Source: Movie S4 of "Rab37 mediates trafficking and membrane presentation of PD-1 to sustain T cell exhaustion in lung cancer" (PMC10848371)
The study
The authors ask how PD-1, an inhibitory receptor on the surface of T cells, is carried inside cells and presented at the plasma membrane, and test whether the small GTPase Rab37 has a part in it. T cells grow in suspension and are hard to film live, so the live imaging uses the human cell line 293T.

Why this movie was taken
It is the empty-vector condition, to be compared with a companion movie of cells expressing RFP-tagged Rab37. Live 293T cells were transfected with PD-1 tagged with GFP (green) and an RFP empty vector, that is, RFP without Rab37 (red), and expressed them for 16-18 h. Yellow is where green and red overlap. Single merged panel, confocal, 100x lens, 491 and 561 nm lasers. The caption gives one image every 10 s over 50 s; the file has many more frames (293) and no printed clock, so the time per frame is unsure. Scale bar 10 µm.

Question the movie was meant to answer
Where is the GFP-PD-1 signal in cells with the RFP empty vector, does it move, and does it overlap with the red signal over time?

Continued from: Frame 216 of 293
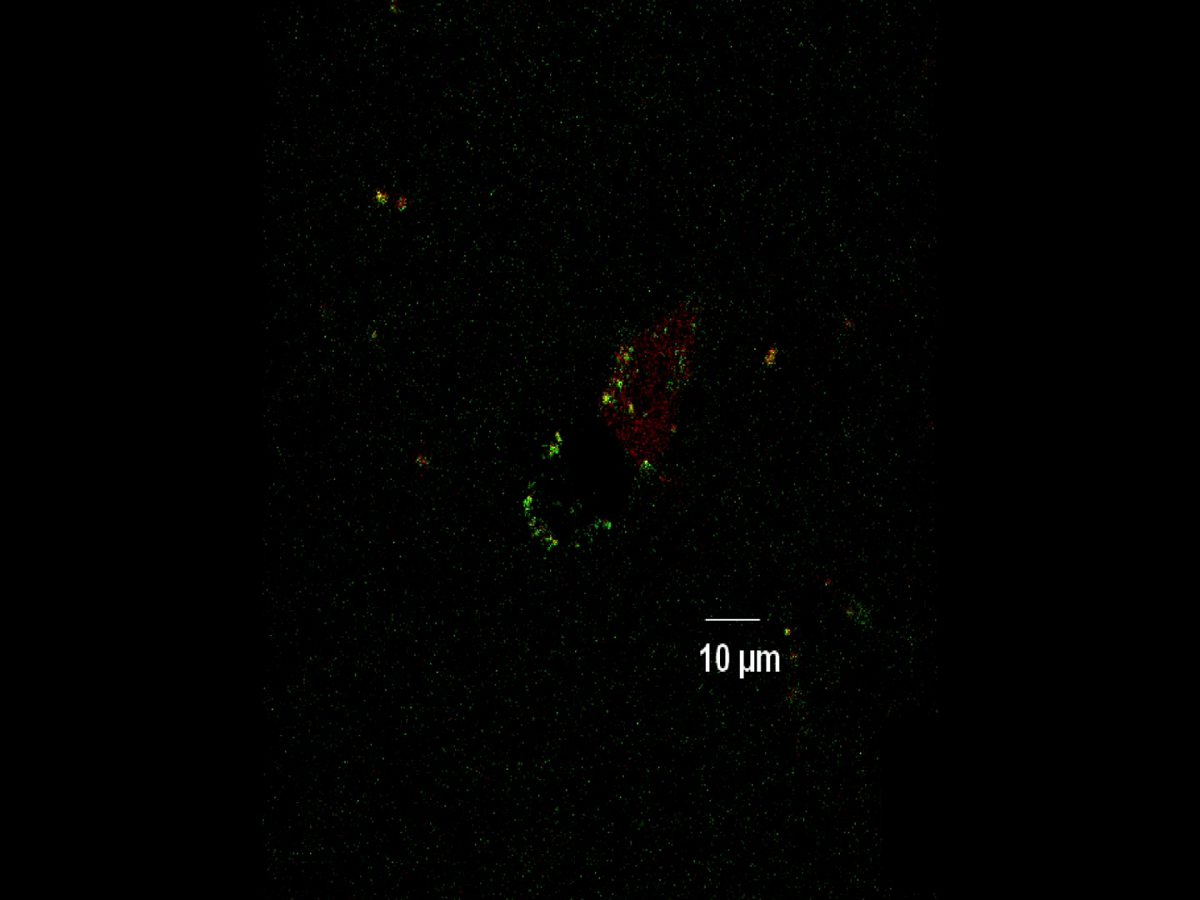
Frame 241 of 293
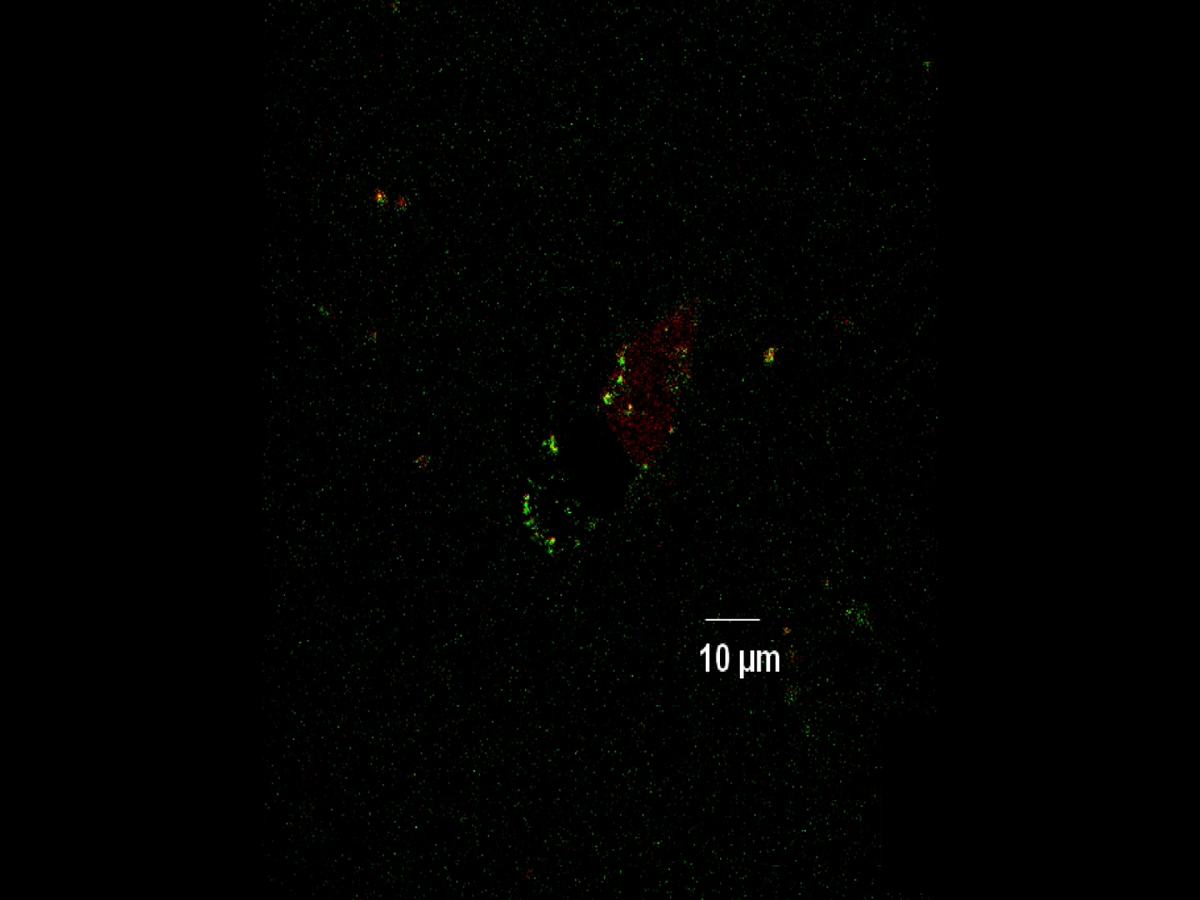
PD-1 tightens along the flank of the RFP-positive cell, again without crossing the cytoplasm. From about midway through the interval, the loose upper flank group condenses into a short row of compact puncta lining the edge, while the main flank cluster and the spot in the body stay anchored. At the end opposite the process, the PD-1 cluster dims and shifts about 0.5 µm outward together with the RFP-filled edge, so it is carried as the cell end creeps forward. Faint PD-1 scatters just beyond that edge, as it did earlier, so a thin membrane margin is likelier than PD-1 release.

In the RFP-negative neighbour, the two apical puncta rejoin into one clump, while the far-base spot loosens early and almost disappears. Faint puncta inside this cell become clearer, but none is seen arriving from the base, so endocytosis cannot be inferred.

RFP stays diffuse. The flank puncta become richer in GFP-PD-1, whereas a basal-corner punctum in the neighbour gains RFP-channel signal, so overlap remains unreliable as evidence of co-transport.

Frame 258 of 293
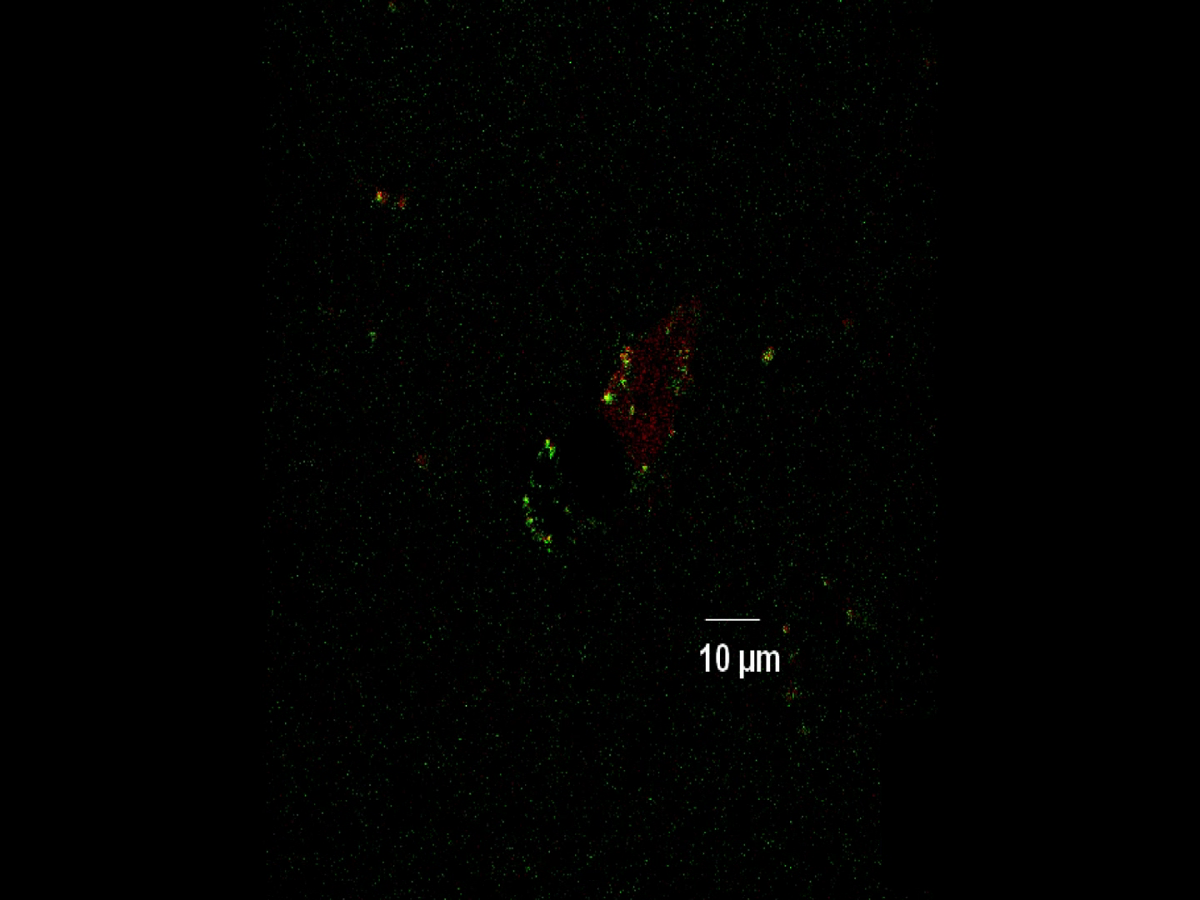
PD-1 loosens along the upper flank of the RFP-positive cell, reversing the compact row it had just formed, and still does not cross the cytoplasm. The topmost puncta broaden from about midway through the interval, while the main flank cluster stays anchored and becomes more compact and brighter by the end. Loosely tethered vesicles that regroup, or tilting edge membrane, explain this better than stable docking. The body spot shrinks and dims in place, and weak puncta again gather just inside the opposite margin, consistent with the recurring local structure there.

In the RFP-negative neighbour, the apical clump gradually narrows into a short streak pointing toward the cell body, as it has before. The lateral puncta stay lined up along the edge, and the internal puncta fade without visibly reaching it, so neither recycling nor degradation can be inferred.

RFP remains diffuse. The topmost flank puncta redden, but an extracellular particle also reddens and then becomes greener, so RFP recruitment to PD-1 carriers remains unsupported.

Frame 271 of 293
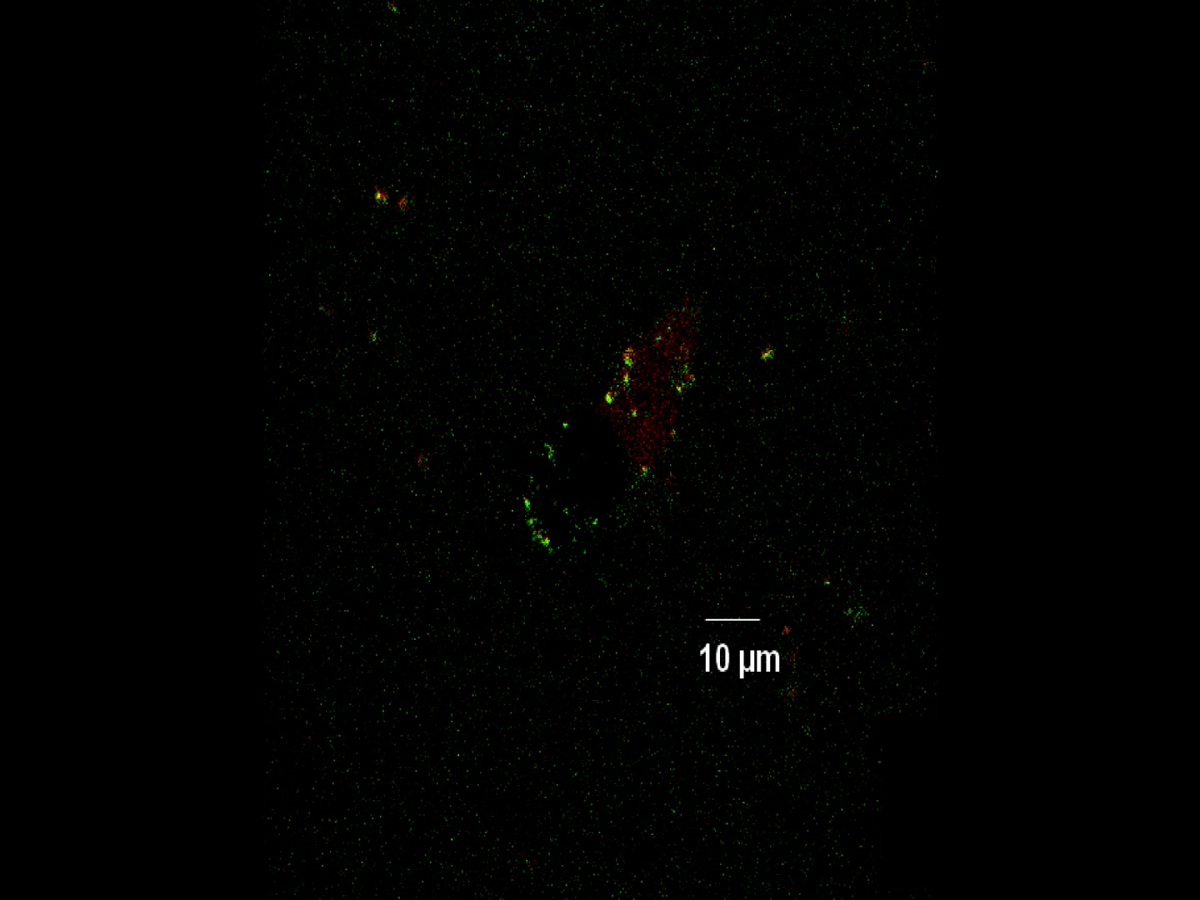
PD-1 makes what may be its clearest short displacement so far in the RFP-negative neighbour. A compact PD-1 spot appears early in the interval, roughly 5 µm from the apical clump on the side toward the RFP-positive cell, and then stays put. The apical clump loosens and dims over the following frames, so a vesicle may have left it and moved along the edge. With no intermediate position visible, though, separate PD-1 entering the plane is equally possible, and the clump is still losing signal after the spot has formed. The far-base spot condenses again over the same period, which favours a slight shift through the plane.

In the RFP-positive cell, the upper flank puncta tighten into a row again, the body spot becomes compact, and the loose patch inside the opposite margin condenses into a few puncta by the end. The main flank and end clusters hold their positions on the cell edge, consistent with confined vesicles regrouping.

RFP remains diffuse and forms no carrier that crosses the cell with PD-1; the neighbour's new spot shows no obvious RFP-channel signal.

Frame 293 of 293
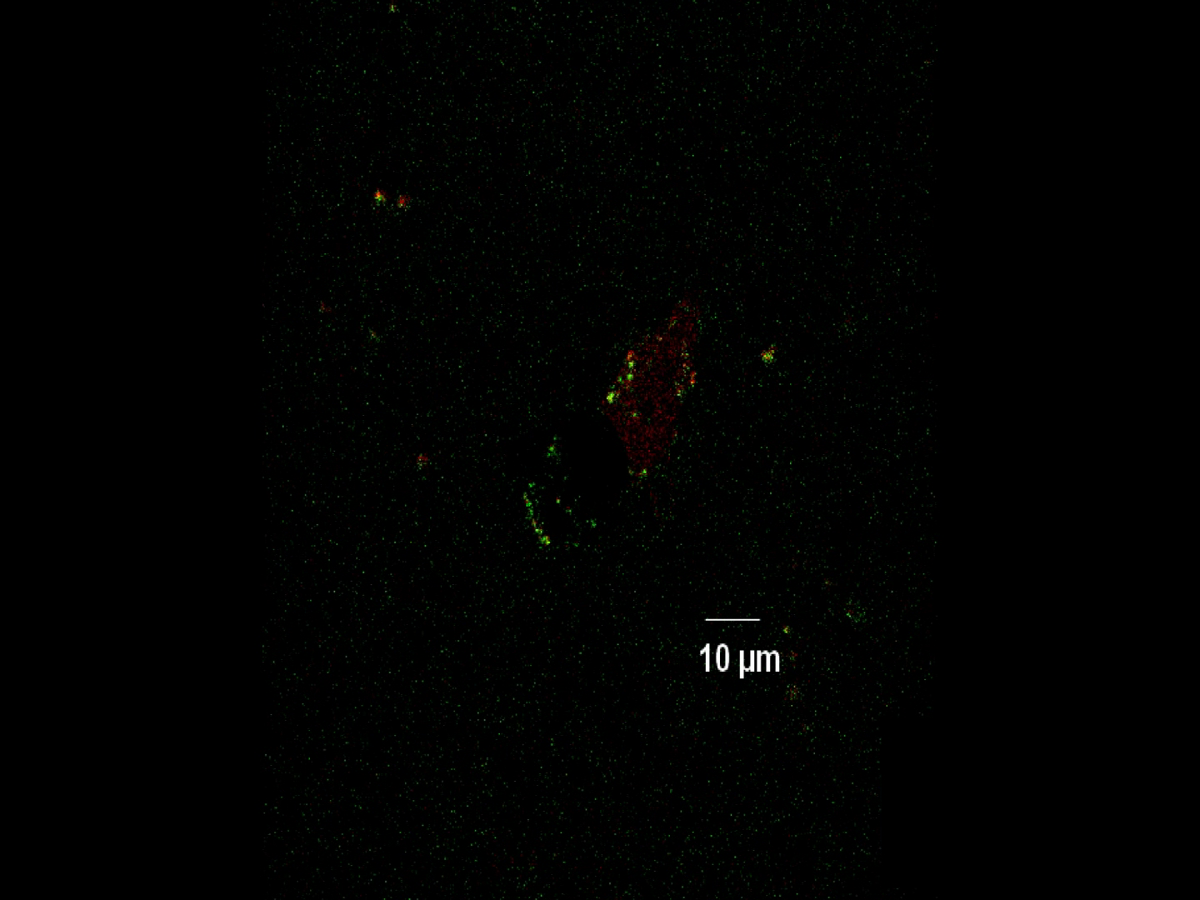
PD-1 ends the movie as it began, held in clusters near the edges of both cells and rearranged only locally. In the RFP-negative neighbour, the spot that appeared near the apical clump persists for most of the interval and then vanishes in place, while the clump stays weak. The spot takes no visible path back, so I now favour PD-1 passing through the plane over the displacement I suggested. The lateral puncta spread into a thin curved row along the edge, as they have before.

In the RFP-positive cell, the end opposite the process creeps outward by about another 0.5 µm, and its PD-1 cluster moves with the RFP-filled edge. The main flank cluster stays on its edge while the upper flank puncta shift slightly. A small PD-1 spot near the stump of the process becomes clear and fades again, and the body spot weakens in place.

RFP remains diffuse. A margin punctum gains RFP-channel signal, but such signal also marks particles outside the cells. Across the movie, overlap varies locally. A few margin puncta carry both signals as they slide 2 to 4 µm along the edge, but none crosses the cytoplasm, and fast or small carriers could have been missed.

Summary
PD-1 normally reaches the plasma membrane in vesicles and can be endocytosed and recycled; Rab GTPases guide such traffic. Here RFP carries no Rab and stays diffuse, marking the cytoplasm of one cell. GFP-PD-1 forms clusters near the edges of this cell and of an RFP-negative neighbour, probably cortical vesicles or membrane patches.

From frame 3 to 293, these clusters loosen, split and regroup reversibly, but none visibly crosses a cell. Some are carried with the cell edge: the main flank cluster ends about 1.5 µm inward, and from about 200 the end opposite the process advances nearly 2 µm with its PD-1 cluster. A loose patch inside the opposite margin is present from the start and varies, densest at 132, thin around 155 and 201, denser again after 216. The process tip fades in place by about 75, leaving a knob at the neck by 83. PD-1 and RFP signals fall by nearly half, as do some extracellular particles, so bleaching probably contributes.

Exact times are unknown. The picture renews about every three frames and each renewal blends with earlier ones, so the file holds many more images than the caption's six, and fast events are smeared.

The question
The movie answers partly. Location is clear at this resolution: PD-1 lies mostly in peripheral clusters, with fewer internal spots (frames 3, 68, 293). Movement is local. The longest tracks are two puncta on the margin opposite the flank: one slides about 3.5 µm toward the cell end over the movie; the other moves about 2 µm that way and returns by 191. Fast, small or out-of-plane carriers could be missed. The apparent 5 µm displacement at 271 is better explained by PD-1 passing through the plane, because the spot vanishes by 293.

Overlap is real in the image but mostly not informative. In the neighbour, which has no diffuse RFP, PD-1 puncta still carry about half as much RFP-channel signal as GFP, at a steady ratio, as bleed-through would give. Bleed-through plus diffuse RFP accounts for most overlap in the RFP-positive cell. The two sliding margin puncta do carry both signals together, but similarly mixed particles lie outside cells, so autofluorescent granules are possible. Co-movement alone therefore does not show transport by a shared carrier. In the companion movie RFP-Rab37 is punctate rather than diffuse, but with only one RFP-positive cell here, this control cannot by itself establish what Rab37 does.

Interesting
1. The RFP-positive cell's visible process ends over 10 µm closer to the body (frames 3, 83, 293), but its swollen tip fades where it is and the neck knob first extends by 2 to 3 µm. Draining of cytoplasm or movement out of the plane therefore fits better than visible retraction. Moderately sure. Z-stacks with a membrane dye and lower light would test it.

2. PD-1 and the RFP-channel signal move together in puncta that slide along one margin. They could be endosomes or lysosome-like autofluorescent granules carried by cortical flow or cell creeping. I am confident of the shared movement, unsure of the identity. GFP-only and untransfected controls, lysosome markers and faster imaging would distinguish these.

3. A smooth oval more than 10 µm long, free of PD-1, RFP and even medium speckle, lies between the two PD-1 patterns throughout. Cell interiors in the Rab37 movie are just as dark, so it is probably the neighbour's nucleus or an unlabelled cell, and the apparent bias of the neighbour's PD-1 away from its contact may simply reflect this. Moderately sure. Brightfield, membrane and nuclear stains would test it.

